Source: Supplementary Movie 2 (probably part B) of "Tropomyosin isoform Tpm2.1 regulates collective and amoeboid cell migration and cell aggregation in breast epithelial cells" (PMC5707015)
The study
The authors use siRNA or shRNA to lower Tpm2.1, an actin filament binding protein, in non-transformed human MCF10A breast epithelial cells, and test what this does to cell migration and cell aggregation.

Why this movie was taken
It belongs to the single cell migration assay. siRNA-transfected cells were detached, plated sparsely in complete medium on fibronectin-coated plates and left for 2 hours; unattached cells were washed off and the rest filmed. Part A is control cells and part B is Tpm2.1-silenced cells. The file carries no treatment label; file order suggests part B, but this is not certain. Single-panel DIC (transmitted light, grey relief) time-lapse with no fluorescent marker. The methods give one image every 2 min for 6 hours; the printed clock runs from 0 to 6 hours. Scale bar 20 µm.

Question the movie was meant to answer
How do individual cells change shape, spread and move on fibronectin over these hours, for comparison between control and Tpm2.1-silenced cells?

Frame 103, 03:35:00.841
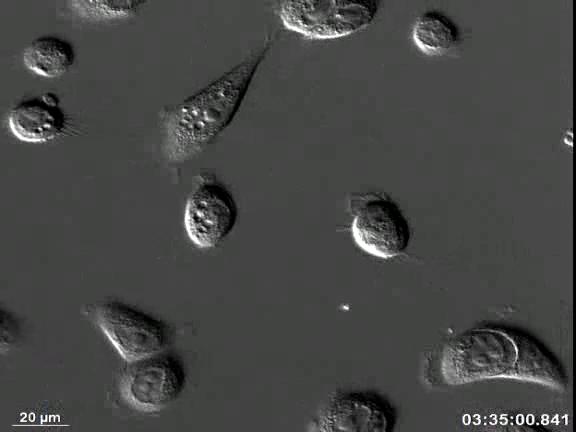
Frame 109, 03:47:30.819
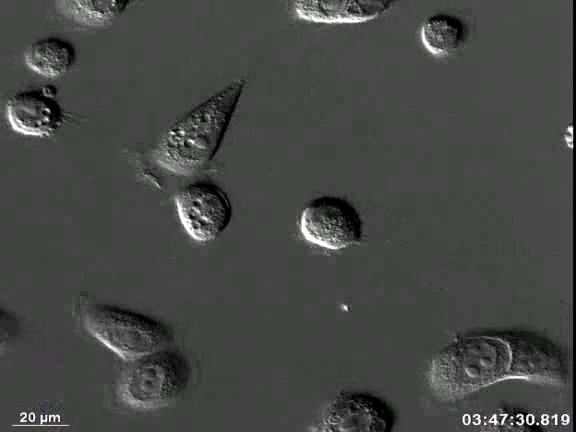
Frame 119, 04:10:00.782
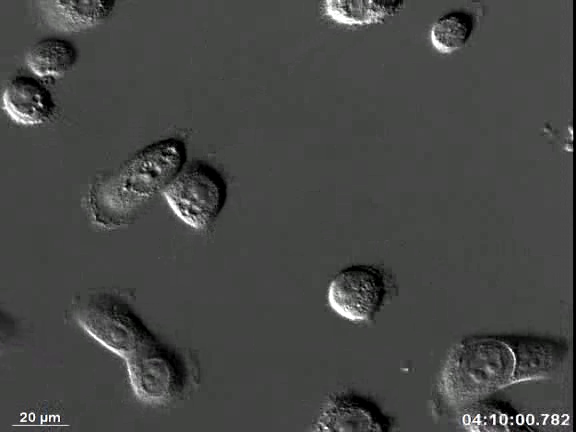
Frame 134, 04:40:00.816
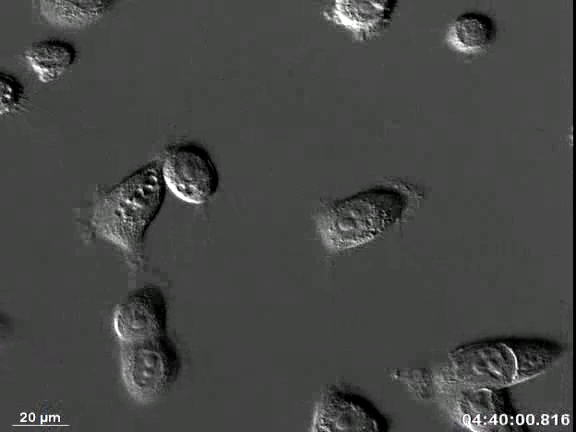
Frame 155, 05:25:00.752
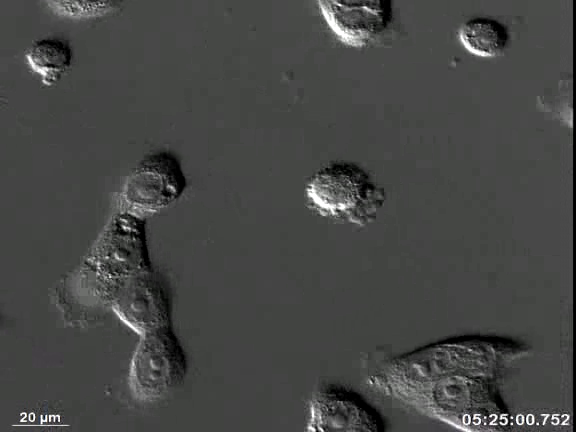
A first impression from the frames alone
Thin front rotates counterclockwise round a compact fast cell for two loops. Seen: after tail release the fringe moves round the edge (left, below, right, top), and the body follows at about 1.5-2 µm/min. The same direction returns after a two-ended stall. Polarity is neither lost nor fixed; it precesses. Inference: the protrusion site may drift steadily, from a travelling actin wave or a chiral cortex. Only one cell does this, and the companion movie's most mobile cell turned both ways.

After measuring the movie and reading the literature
A freed breast cell circles twice, same direction
After breaking away from its neighbours, one tropomyosin-depleted breast epithelial cell crawled two similar small circles in the same direction (about 13 µm radius, roughly an hour each), with a two-ended stall and a sharp reversal between them; it was the only one of 14 tracked cells to do so.

One cell of about 14 tracked in the two single-cell movies made full loops: 1 of about 8 here, 0 of about 6 in the control. What follows describes that cell only. The needed tests, many isolated cells with an actin or Rac reporter, with and without Tpm2.1, cannot be run on these movies.

The cell pulls free of its neighbours, rounds up and crawls across open fibronectin. By eye its thin front lies at upper left, then below, right and top, and the body follows round a loop. It then protrudes from both ends, stalls, leaves to the upper right and makes a second loop in the same direction.

The body's path is measured. Heading turned +363°, reversed by about 107° in the stall, then turned +418°. Turning was positive in 20 of 20 and 23 of 25 steps, which overlap and so are not independent. Fitted radii were 13.3 and 13.4 µm, speeds 1.57 and 1.56 µm/min.

The front is less secure. My automatic fringe angle failed to show the second loop; there it rests on unblinded eye reading, and part of that rim is blebby. At frames 129-136 control passes from one end to the other. So "precesses" is too strong.

Mechanism is inference. I favour persistent turning, with protrusion spreading on one flank. Chance is a serious rival: random turning gave this net rotation in 0.6% to 25% of runs, and 9-16% with settings near the cell's own. That two loops share a hand is weak evidence for memory. A fixed chiral cortex is weaker: the one clearly mobile control cell turned about 271° counterclockwise and 228° clockwise, although a slower one turned mostly counterclockwise, and image handedness is unknown.

Figure 3C uses this movie as Tpm2.1 siRNA and circles this very cell as its example of motility. The passages read report faster motility and larger spreading, not circling. The cell covers about 232 µm of path for 39 µm net displacement, so its displacement between stills reflects circling as well as travel.

The nearest work opened is keratocytes with protrusion waves on sticky surfaces, faster and without circling in what I read; Dictyostelium has a clockwise bias. What remains new is a single measured case, useful as a lead.

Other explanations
1) Correlated random turning, same hand twice by chance. For: 1 cell and 2 loops (two independent loops match half the time); zero-mean simulations (SD 12-18°/frame, correlation 3-8 frames) reached 660° net in 0.6% to 25% of runs. The settings nearest this track's own statistics (rms 14.5°, correlation 5-8 frames) gave about 9-16%; those settings borrow from the track being tested. The control cell's smaller SD was not simulated. Against: near-equal radii, few sign changes within loops. About 0.35.
2) Fixed chiral cortex. For: same hand twice, and the swing before release; a slower control cell (track 6) turned 39° counterclockwise against 3° clockwise. Against: the only clearly mobile control cell (tracks 5 and 7, which the frames show to be one cell) turned about 271° counterclockwise and 228° clockwise; two slow cells in the main movie turned 35° counterclockwise and 29° clockwise; image handedness unknown. About 0.07.
3) Outside steering (flow, contacts, uneven fibronectin). Other cells do not circle in step; patchy fibronectin is untested. About 0.05.
4) Artefact (drift, repeats, compression). Repeats only slow the clock; the upper-left cell holds still in its tracked parts, 0.03-0.05 µm/min. About 0.03.

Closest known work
Nearest opened: PMC3086868 (passages): fish keratocytes on high adhesion show travelling protrusion waves along the leading edge, 100-400 s periods. Same: protrusion moving along the edge. Different: much faster, and no whole-cell circling in the passages read. PMC5736583 (passages): Dictyostelium migrates with a clockwise bias on 2D; a population bias in another organism. PMC7067805 (passages): single human keratinocytes on fibronectin; no circling in the passages read. PMC4619082 and PMC2645504 (opened for circling terms): no match. Abstract only: PMC3110194 (zigzag turning, the opposite), PMC9563996, PMC5010735, PMC3305346. From memory, untested: rotating lamellipodial waves and circular keratocyte paths. Left as new: one measured MCF10A cell making two like loops with a two-ended stall between them.

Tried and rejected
Automatic fringe angle: did not show the second loop; not used for timing. Pixel-difference detection of repeated frames found none because of compression noise; centroid steps were used instead. The whole-field tracker lost this cell after frame 136, so later frames come from a wider-step track; it also picked up the scale bar as tracks (main 7, control 2 and 8) and split single cells, so cell counts are approximate. My first version counted control tracks 5 and 7 as two cells; they are one. The random-turning null depends on assumed parameters. The control cell at upper right has a front that swings back and forth by eye, though its body turned mostly counterclockwise. Ten searches found no report of circling single MCF10A cells; a limited search.

